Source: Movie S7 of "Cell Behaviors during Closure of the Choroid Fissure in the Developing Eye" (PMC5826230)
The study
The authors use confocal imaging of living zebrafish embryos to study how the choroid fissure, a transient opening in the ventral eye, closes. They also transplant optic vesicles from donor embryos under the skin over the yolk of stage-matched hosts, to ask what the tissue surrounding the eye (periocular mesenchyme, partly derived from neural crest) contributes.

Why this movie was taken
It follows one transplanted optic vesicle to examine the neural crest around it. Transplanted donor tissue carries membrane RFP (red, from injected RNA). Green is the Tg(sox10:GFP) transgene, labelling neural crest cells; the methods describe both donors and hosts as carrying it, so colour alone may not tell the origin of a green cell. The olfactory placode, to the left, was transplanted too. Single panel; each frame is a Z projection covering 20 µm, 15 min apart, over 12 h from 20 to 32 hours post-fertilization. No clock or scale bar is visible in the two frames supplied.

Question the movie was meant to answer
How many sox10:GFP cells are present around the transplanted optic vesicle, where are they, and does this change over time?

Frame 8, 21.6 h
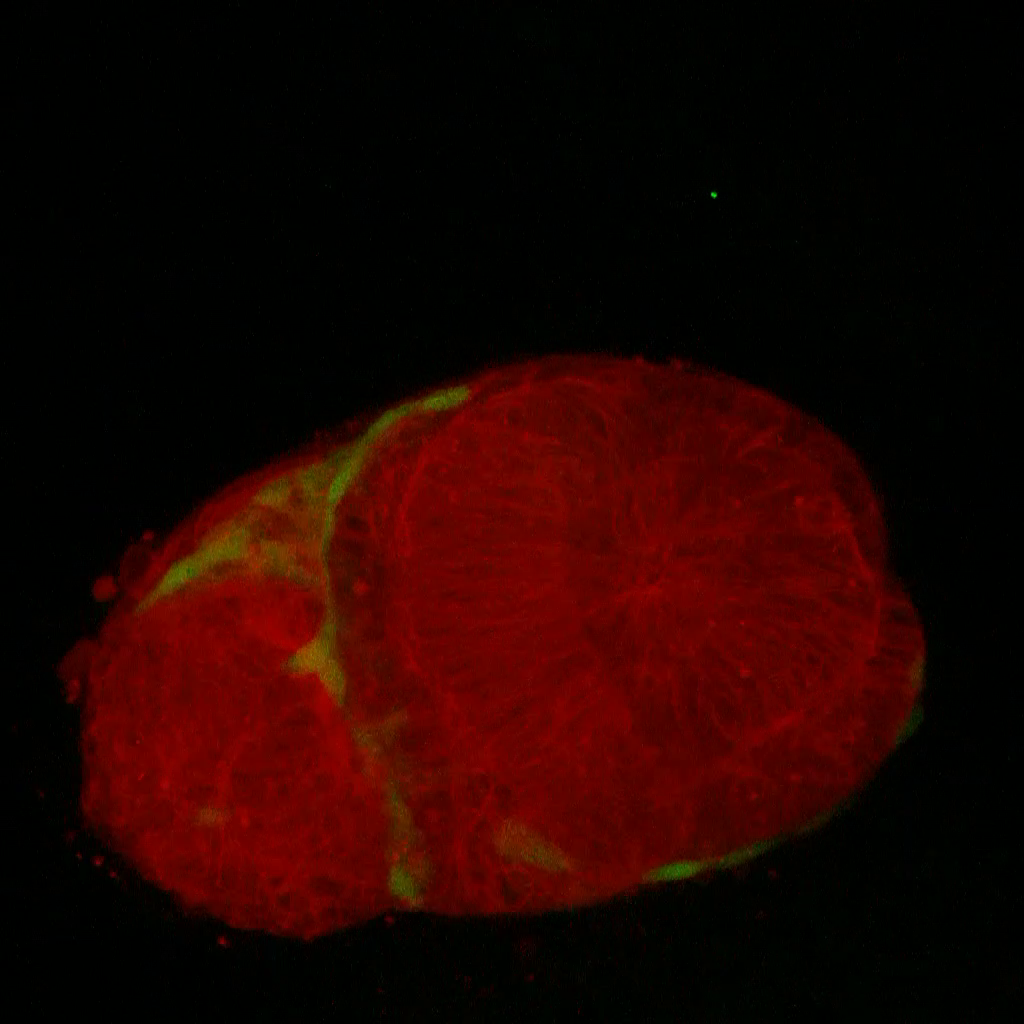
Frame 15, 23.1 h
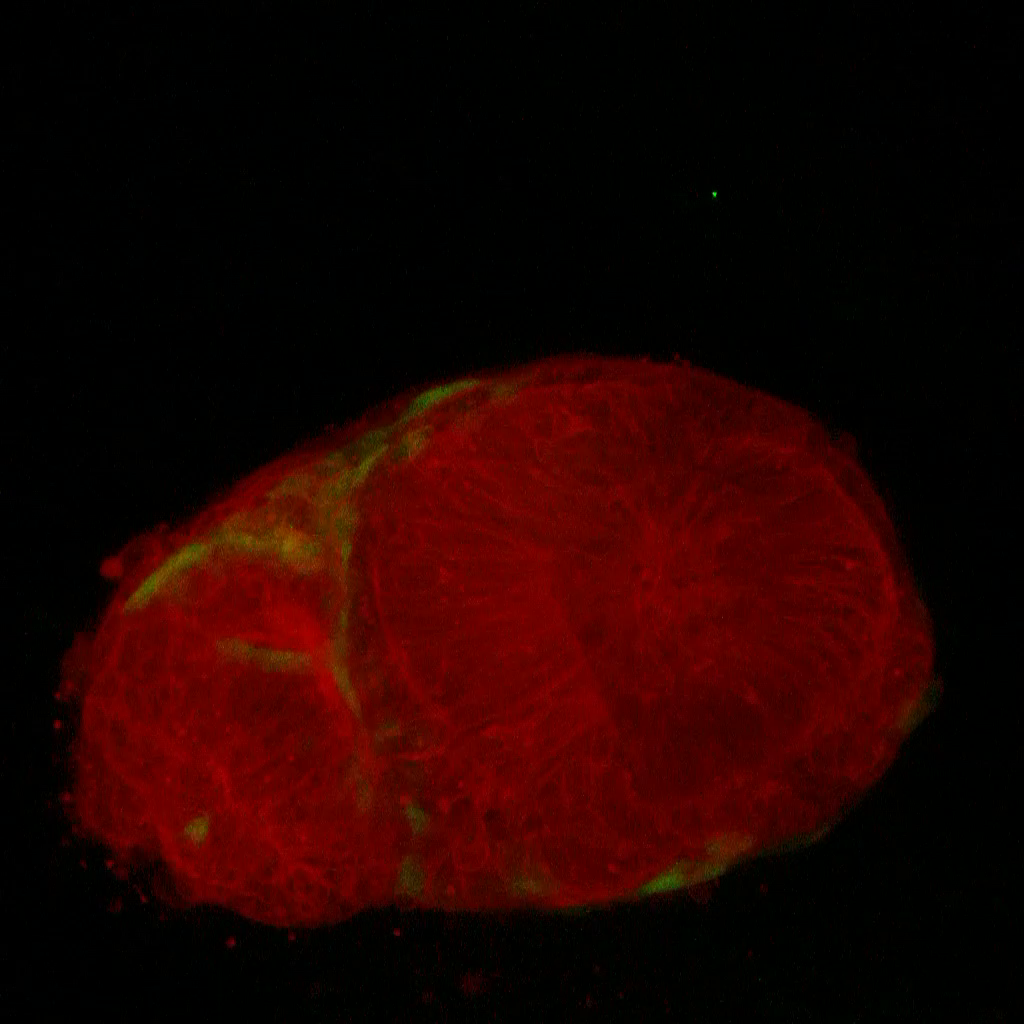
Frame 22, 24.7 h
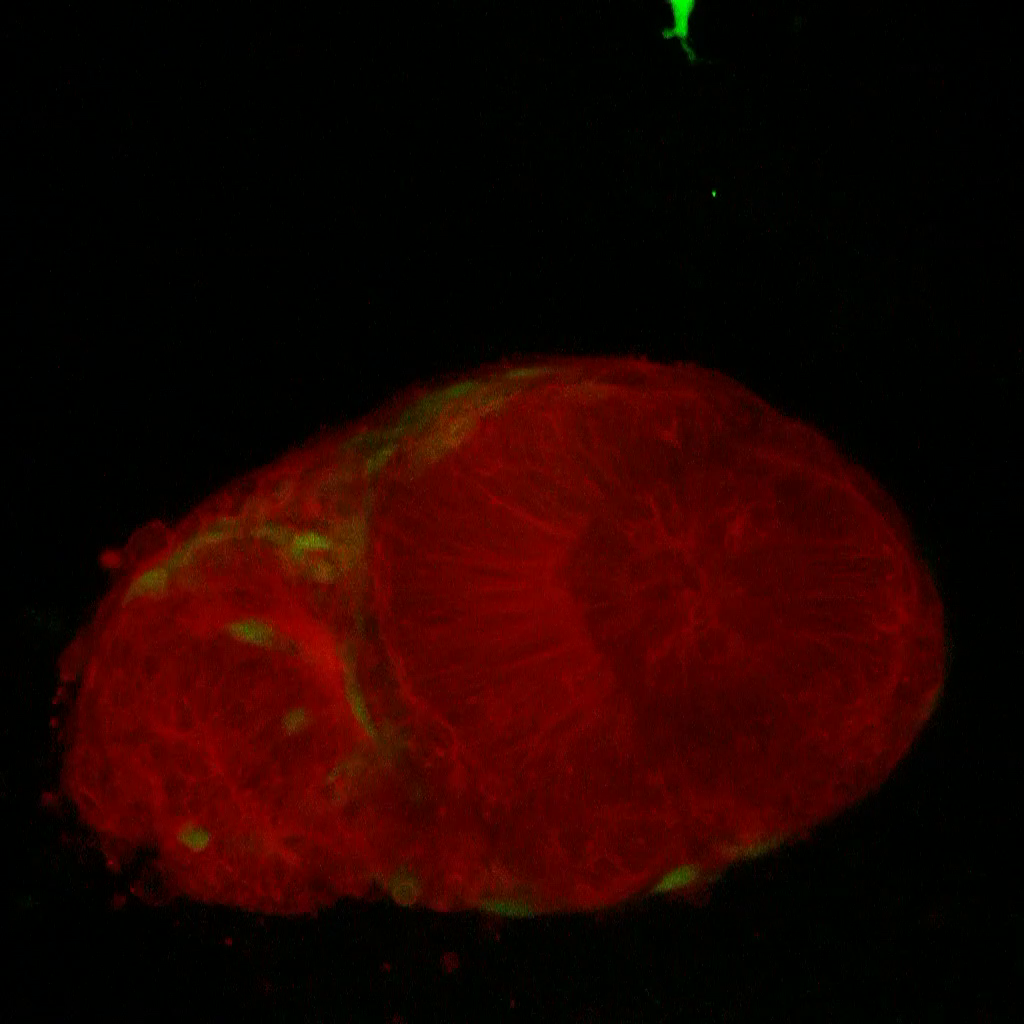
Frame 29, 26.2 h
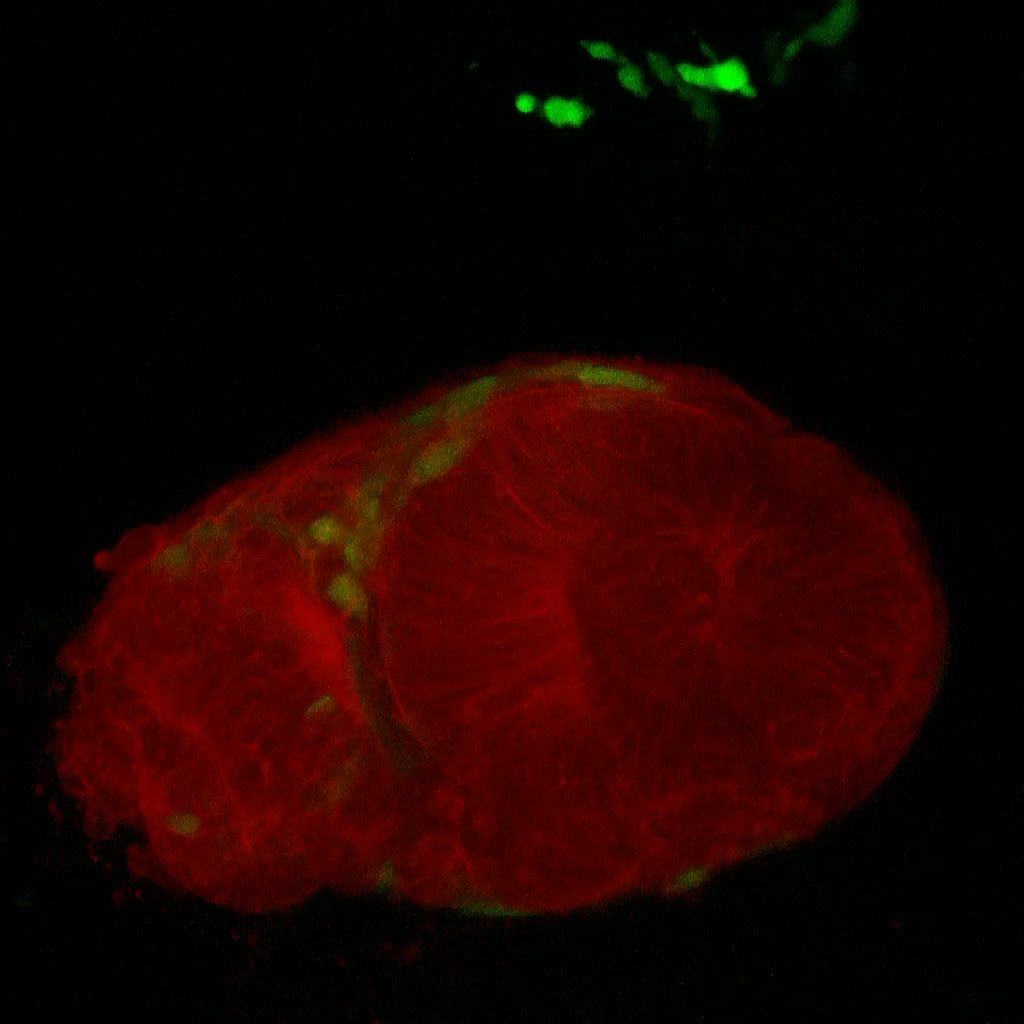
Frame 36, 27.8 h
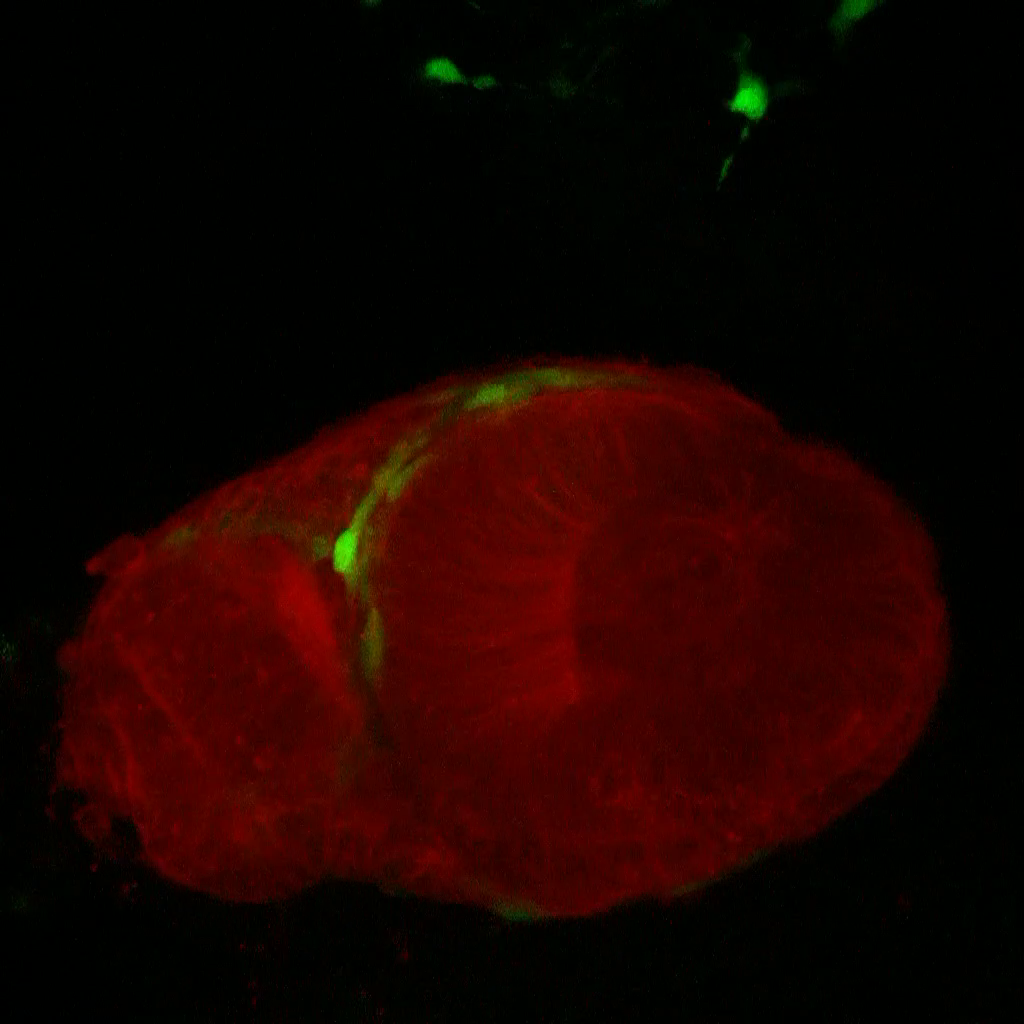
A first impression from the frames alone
The RFP-dense placodal band grows into a long fibrous arc that may be an olfactory axon bundle formed without a brain. Seen: a small patch of strong membrane RFP beside the triangular crest cell at about 21.3 h becomes an elongated, streaked arc along the eye-facing placode border by 24-26 h and remains one of the strongest RFP structures as other RFP dims. The notes use it only as a seam for a crest process. Established elsewhere: tightly packed neurites are rich in membrane, and early olfactory axons bundle at the placode before entering the forebrain. Inference: placodal neurons may be bundling axons along the graft boundary although their normal target is missing. A folded epithelium, an apical surface or a flat cell layer seen edge-on would also look membrane-dense.

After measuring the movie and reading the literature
Membrane-rich streak beside a transplanted eye, possibly nerve fibres
In one of one zebrafish eye grafts where it could be seen, a membrane-rich, fibrous-looking streak consolidates in the companion tissue on the side facing the eye; it may be young nerve fibres, but no nerve marker was used and brain tissue may have come along.

The tests that would settle this, a neuronal marker, a polarity marker and a forebrain marker in the same graft, do not exist in the movie, so cause and tissue identity are untested. What follows concerns one graft.

An optic vesicle was placed on the yolk with a lobe that the caption calls olfactory placode. Along the lobe's eye-facing edge lies a streak rich in membrane RFP. It is real, unsaturated where checked, and remains under two different reference tissues.

Its history differs from the first reading. Patches exist from the first frame on both sides of a triangular sox10:GFP cell. They join stably at about 22.2-22.5 h, while that cell thins and leaves. Some joining may be the cell's space being uncovered or filled. Later lengthening, from 53-82 px to about 200 px relative to the interior, is mainly persistence: the peak rises only about 6%, then falls, while the interior halves. With a fixed threshold the streak shortens. Yet dimming alone is not enough. A region above 1.4 times the interior appears before appreciable dimming, and by frame 49 the streak's ratio rose from 1.34 to 2.18, against 1.20 to 1.42 for thin lines in the lobe and 1.19 to 1.60 for the retinal inner margin.

The streak largely lacks dark cell profiles and splays late. Its alignment beats the interior only in the middle of the movie, not at the start or in the last frames. A thick cell layer separates it from thin lines on the far side, which I take as apical; the streak would then be basal. That favours a fibre layer over a lumen. Olfactory axons exit at 22-24 hpf, but forebrain clusters start axons at 20 hpf, and a line with cells on both sides could be a brain ventricle. I give 60% to nerve fibres, split evenly between nose and brain, and about a quarter to packed endfeet or tilted epithelium.

It repeats in 0 of 1 other graft movies, a weak negative because green cells hide half of that lobe. Figure 3L shows a lobe without it in that section. Figure S1H '34hpf' shows it unlabelled, but by eye it is this same graft upside down at about 30.4-30.7 h, beneath a panel resembling Movie S8.

The nearest known result is olfactory axons stalling at the placode boundary in laminin mutants. An ectopic placode bundling axons without forebrain would be a new setting, but only if identity were shown.

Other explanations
(1) Forebrain fragment with its own tract, about 30% (part of the fibre reading). For: a line inside the lobe has cells on both sides, like a ventricular midline; the vesicle is cut from forebrain. Against: caption says olfactory placode; the paper calls the cups separated from optic stalk/ventral forebrain; a nasal rosette or placode/skin boundary could give such lines. 
(2) Packed basal endfeet, or compressed or tilted epithelium seen edge-on in a 20 um projection, about 25%. For: retinal inner margin behaves similarly (1.19 to 1.60); it abuts the eye. Against: the band goes further (1.34 to 2.18), is about 40-60 px thick, tapers and splays. 
(3) Uncovering by the departing green cell plus dimming and focus change, about 10% as the whole story. For: timing, flat absolute level, shrinking fixed-threshold area. Against: a >1.4x region appears by frames 10-13, when the interior has fallen only 108 to 105, and the band outlasts the controls. 
(4) Apical surface or lumen, about 5%: better candidates are the thin lines opposite; no cavity seen. 
(5) Retinal axons, <1-3%: the band lies across a dark cleft, and the paper shows these leaving at about 69-70 hpf.

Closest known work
Nearest: PMC11666240 (opened, passages): zebrafish olfactory axons exit at 22-24 hpf; in laminin gamma1 mutants most stall at the placode/brain boundary. Same: stage, axons gathering at a placode edge. Differs: in place, brain present, axons marked. 
PMC5561127 (opened, passages): olfactory axons form by somata moving from tips held at the brain; cut axons often regrow. Same: stage and bundle. Differs: brain present. 
PMC5665474 (opened, passages): mouse Arx-1 mutants lacking proper bulbs have olfactory fibres tangled in a mass. Differs: species, late stage. 
PMC6372587 (opened, passages): forebrain clusters begin axons at 20 hpf, the alternative source. 
PMC3601810 (search abstract only): crest origin of some nose neurons; not about the band. 
Left as new, if the identity were proved: bundling in an ectopic placode on the yolk. Searches found no direct case; older amphibian grafts are mostly outside this library.

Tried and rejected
First threshold run clipped the band and used a whole-lobe reference; replaced by checks. A straight-line kymograph missed the curved band. Fixed threshold 115 merges early tissue. Edge/cleft measurements gave no stable lobe size and no scale is available, so no micrometre sizes or lobe-size argument are used. Summed excess with a falling cut-off is not independent of dimming and is dropped. Single-fibre tracing was defeated by stripe noise. The S8 measurement could not be made on half of the lobe because of GFP.

